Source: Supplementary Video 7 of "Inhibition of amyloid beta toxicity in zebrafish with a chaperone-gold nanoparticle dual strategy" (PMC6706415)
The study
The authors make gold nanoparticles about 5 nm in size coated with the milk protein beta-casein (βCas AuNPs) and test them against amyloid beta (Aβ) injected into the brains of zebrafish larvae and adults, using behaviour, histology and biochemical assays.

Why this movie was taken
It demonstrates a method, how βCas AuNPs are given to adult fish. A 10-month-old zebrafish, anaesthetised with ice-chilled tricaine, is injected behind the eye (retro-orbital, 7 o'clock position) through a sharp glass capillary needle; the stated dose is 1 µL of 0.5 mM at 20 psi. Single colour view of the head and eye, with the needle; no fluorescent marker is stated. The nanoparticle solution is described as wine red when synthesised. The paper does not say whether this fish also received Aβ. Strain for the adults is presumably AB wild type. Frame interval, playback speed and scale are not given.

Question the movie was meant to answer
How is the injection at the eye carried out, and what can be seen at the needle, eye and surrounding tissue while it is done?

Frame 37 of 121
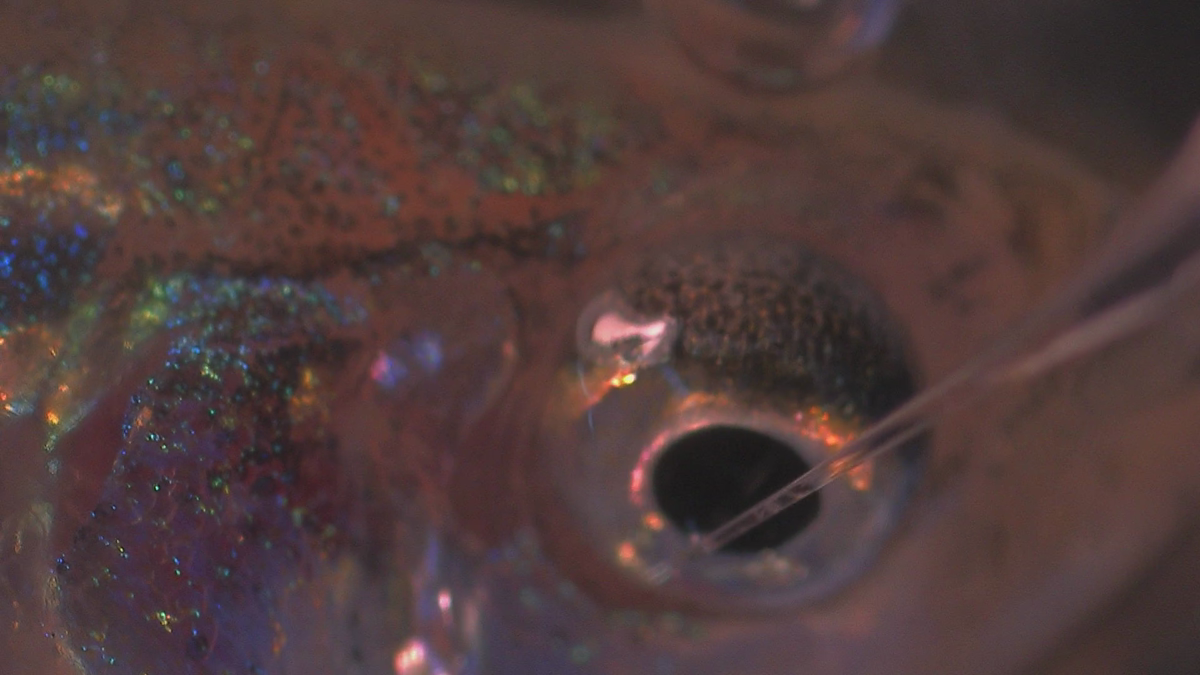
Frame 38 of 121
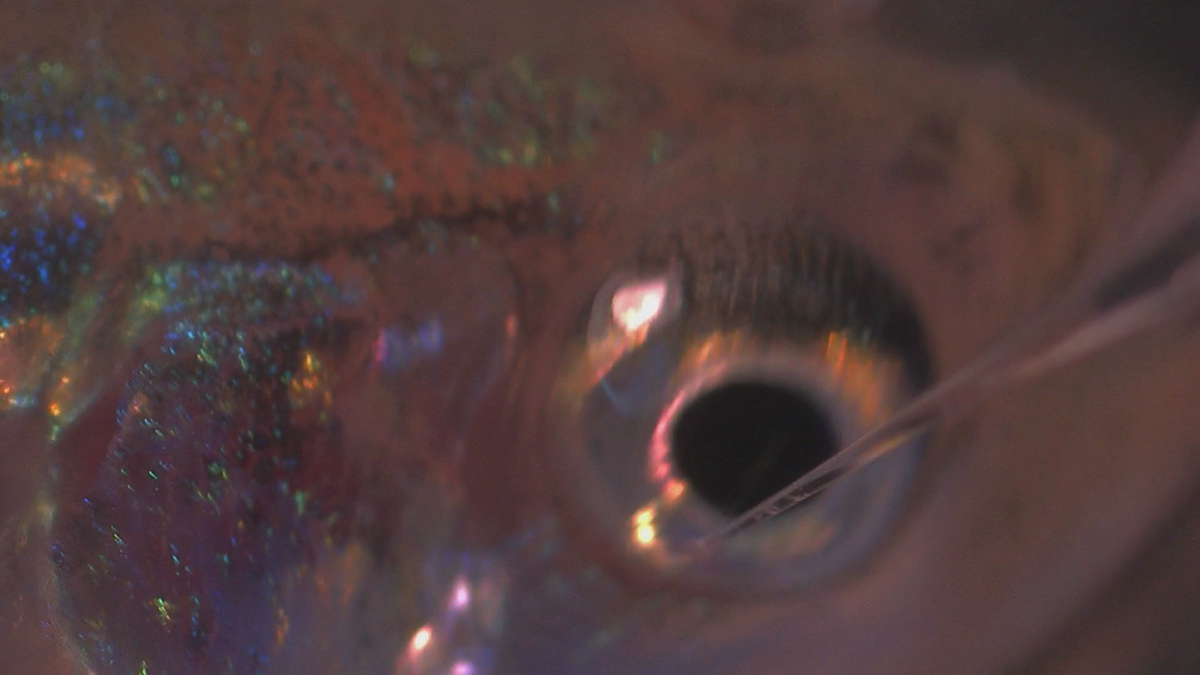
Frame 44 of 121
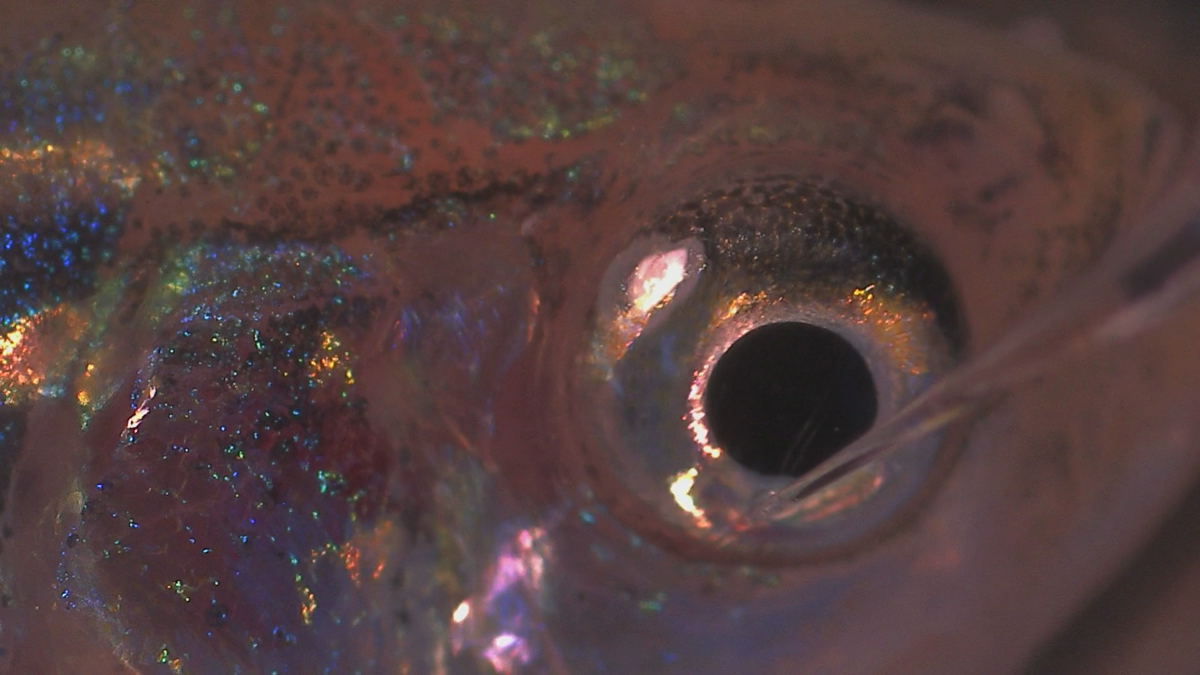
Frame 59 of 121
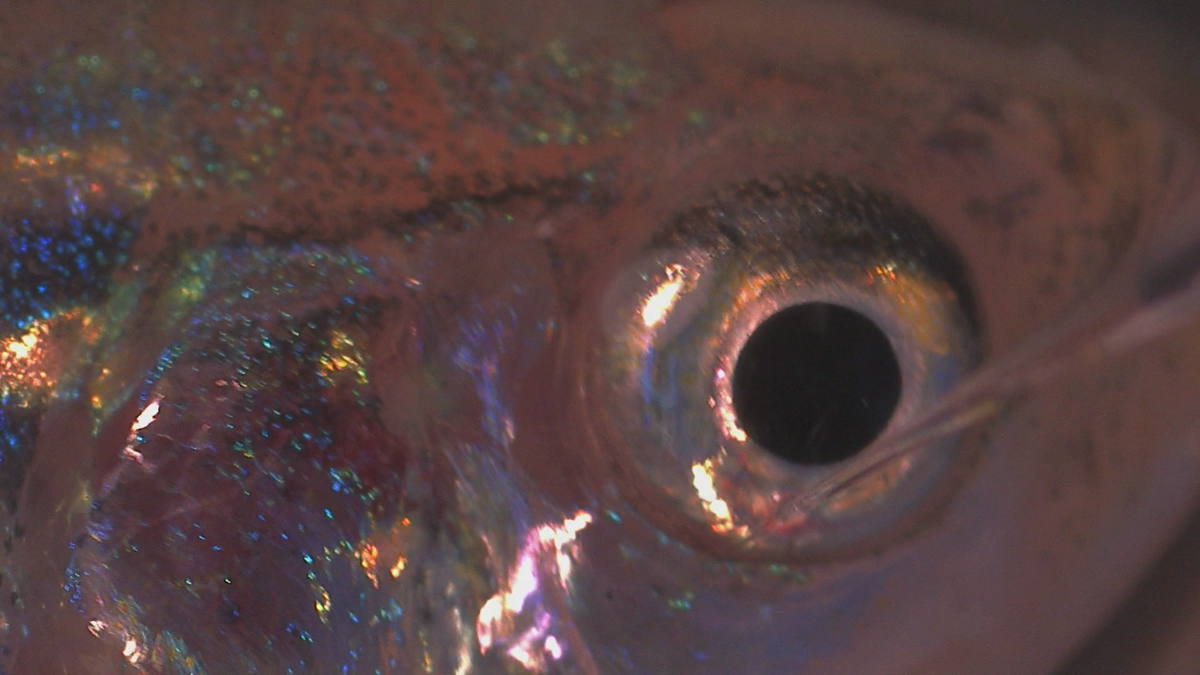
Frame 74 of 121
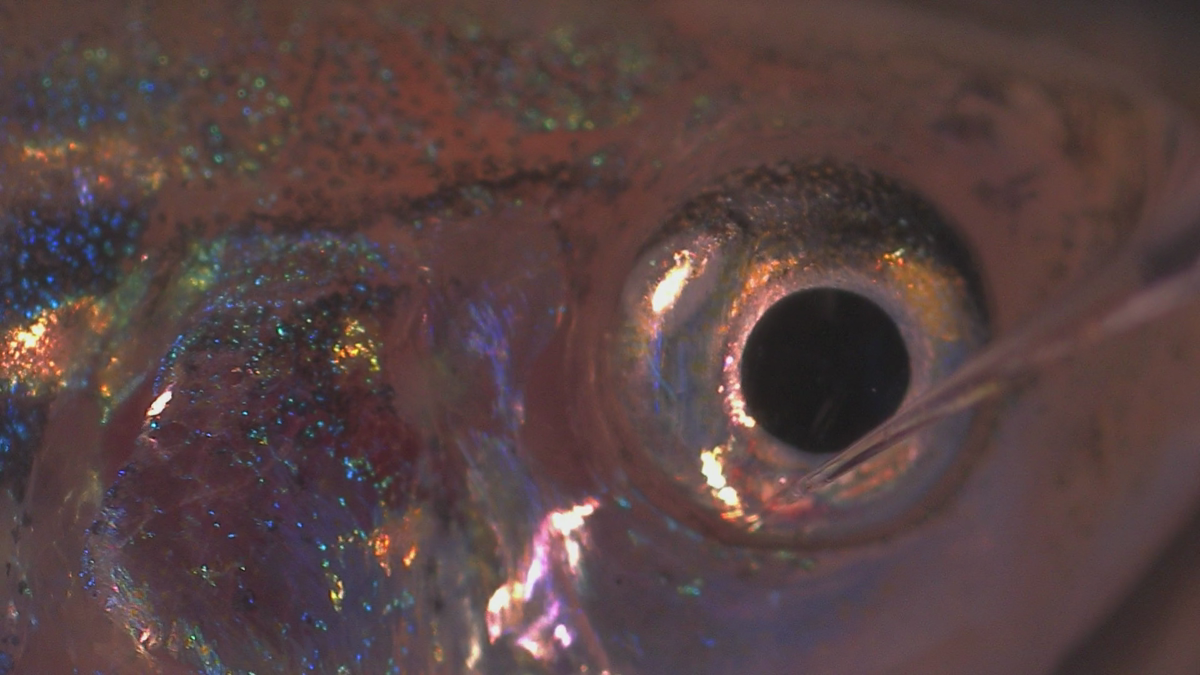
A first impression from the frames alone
The needle tip stays visible in front of the iris, so any penetration shown may be into the cornea or anterior chamber instead of behind the globe. Frames: a faint streak continues past the glint at 37. At 62-66 a fine line runs past the broad shaft to the ventral-posterior rim, always seen over the iris and never hidden by the globe. Established: the cornea is clear and the iris reflective, so a tip behind the globe or iris should disappear from view. Inference: on this view the tip lies on the cornea, in a corneal dimple, or in the anterior chamber, at least until it reaches the rim. Dose in the anterior chamber would drain and distribute differently from dose in retro-orbital vessels, which matters for the claimed systemic route. A short final segment behind the rim, out of view, is still possible.

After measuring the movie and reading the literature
Needle crosses eye's front, ends at lower rim
In this one film of an injection beside an adult zebrafish's eye, the glass needle crosses in front of the iris and is lost at the lower rear rim, the entry point the authors state, so the film cannot show whether the dose went behind the eye, into it, or only onto it.

The tests that would decide this (a side view, a tracer, or sections of the eye) do not exist in this material. Everything below comes from one fish in one movie.

What is seen. A glass capillary comes in from the snout side and lies across the front of the eye. The first reader saw its end in front of the iris and asked whether the dose entered the eye instead of the space behind it. A faint line does run past the bright glint, at 36-37 and again later. In frames 41-80 I can follow it clearly towards the rim in only 7 of 40 frames, 62-68. The visible shaft is never hidden by the globe.

What is not seen is the tip. In 5 of 5 frames read between 16 and 37 the square end near the glint keeps its distance to another mark in the capillary, and in frame 16 the needle runs about 55 px past it. Early on, the needle tapers to a point; in 4 of 4 later frames its last visible pair of streaks is still 10-12 px apart. I infer that the finest part is hidden. A broken tip, fluid magnification or iris glints could mimic this.

The line is lost about 2.2 pupil radii from the pupil centre at about 6.8 o'clock, just inside the skin ring. The Methods state 7 o'clock, and the reader allowed for a short hidden segment there. Between frames 75 and 76 a meniscus-like line in the bore lies 25-30 px nearer the tip while the shaft seems still, so fluid may have moved with the needle in this place. That it is the dose is inference.

Evidence against my reading: the eye tilts (pupil ratio 0.97 to 0.63) and springs back, which could be puncture; the collar stays near one place on the eye in 44-75, as an entry site would; and R/G rises slightly at 7 o'clock and posteriorly after withdrawal, though other sectors fall. No red fill, bleeding or pupil change is visible, but the dose colour is never shown, so absence is weak.

I put entry at the 7 o'clock rim at 55%, cornea or anterior chamber at 25% (20% that a dose went there), surface only at 20%.

Fig. 7 and the passages read test neither tip position nor particle spread in adults; Fig. 4 does so for larvae by another route. The nearest opened zebrafish paper, PMC8844014, shows no check either. What remains is a caution about one movie, not evidence of misplacement.

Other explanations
(B) Through cornea or limbus into the anterior chamber, about 25%. For: beyond the collar the glass loses contrast as it would in liquid; abrupt rebound after strong tilt at 37-38 could be puncture; in frames 44-75 the collar stays within about 25 px of one place on the eye, as an entry site would. Against: in frames 16-37 the collar-like end instead keeps its distance to a capillary mark; no clear kink in the outline; no red fill during 76-80 or afterwards; pupil size unchanged. The collar test is therefore contradictory and decides nothing. Colour test R/G, frames 2-10 vs 92-96: 7 o'clock 1.71 vs 1.78, posterior 1.39 vs 1.47 and pupil 1.06 vs 1.08 rise slightly; 12 o'clock 1.25 vs 1.27, 1-3 o'clock 1.31 vs 1.30; 6 o'clock 1.37 to 1.33 and 4-5 o'clock 1.40 to 1.28 fall. The 7 o'clock and posterior rises go against my reading, but the sectors move in both directions with pose, and no frame gives the colour of released dose, so the test lacks a positive control. (C) External only, in surface fluid or the skin groove, about 20%. For: shaft always in front; globe rolls and springs back as with a slip; no wound seen. Against: no visible pool at the rim, and the fine taper is not seen there. (D) Mirror reflection or motion streak: low; the line recurs in 7 sharp consecutive frames (62-68), though it may explain the rim streaks and those at 82-83.

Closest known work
Nearest opened: PMC8844014, adult zebrafish dosed retro-orbitally by the Pugach 2009 method. Same: species, age class, route. Differs: no film; passages read give no check of tip position. PMC8235414 (opened): gold particles of 5-120 nm perfused into pig anterior chambers ex vivo collect mainly in the outflow tissue, with proposed exit to venous blood; shows why site matters, but other species and deliberate. PMC7139549 (opened): in zebrafish embryos retro-orbital, not intravenous, dosing slowed an eye-region tumour; local effect of the route, no needle test in passages read. PMC3776794 (opened): adult zebrafish cell transplant by cardiac injection; another route. PMC3149973 (Pugach 2009 protocol): could not be opened. PMC3250377, PMC4465700: mouse route, openings only. Left as new: only the caution that this one demonstration movie does not show tip depth.

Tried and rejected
Pupil tracker failed once; the second run was clipped by its crop after about frame 65, replaced by a check. Automatic needle angles were unstable, so angles were set by eye. Collar as a puncture-site test: contradictory. Wine-red dose test: no uniform change, no positive control. Blunt ball at the withdrawn needle end in 91-92 is far out of focus, so a broken tip cannot be judged or excluded. Frames 82-83 are motion blurred and not used. Purple tint at 88 and 93 treated as display or compression colour. Volume moved by the meniscus could not be computed: no scale, no frame interval. Eight literature searches returned no report of such misplacement in adult zebrafish; the earlier draft's 'ten' was wrong.

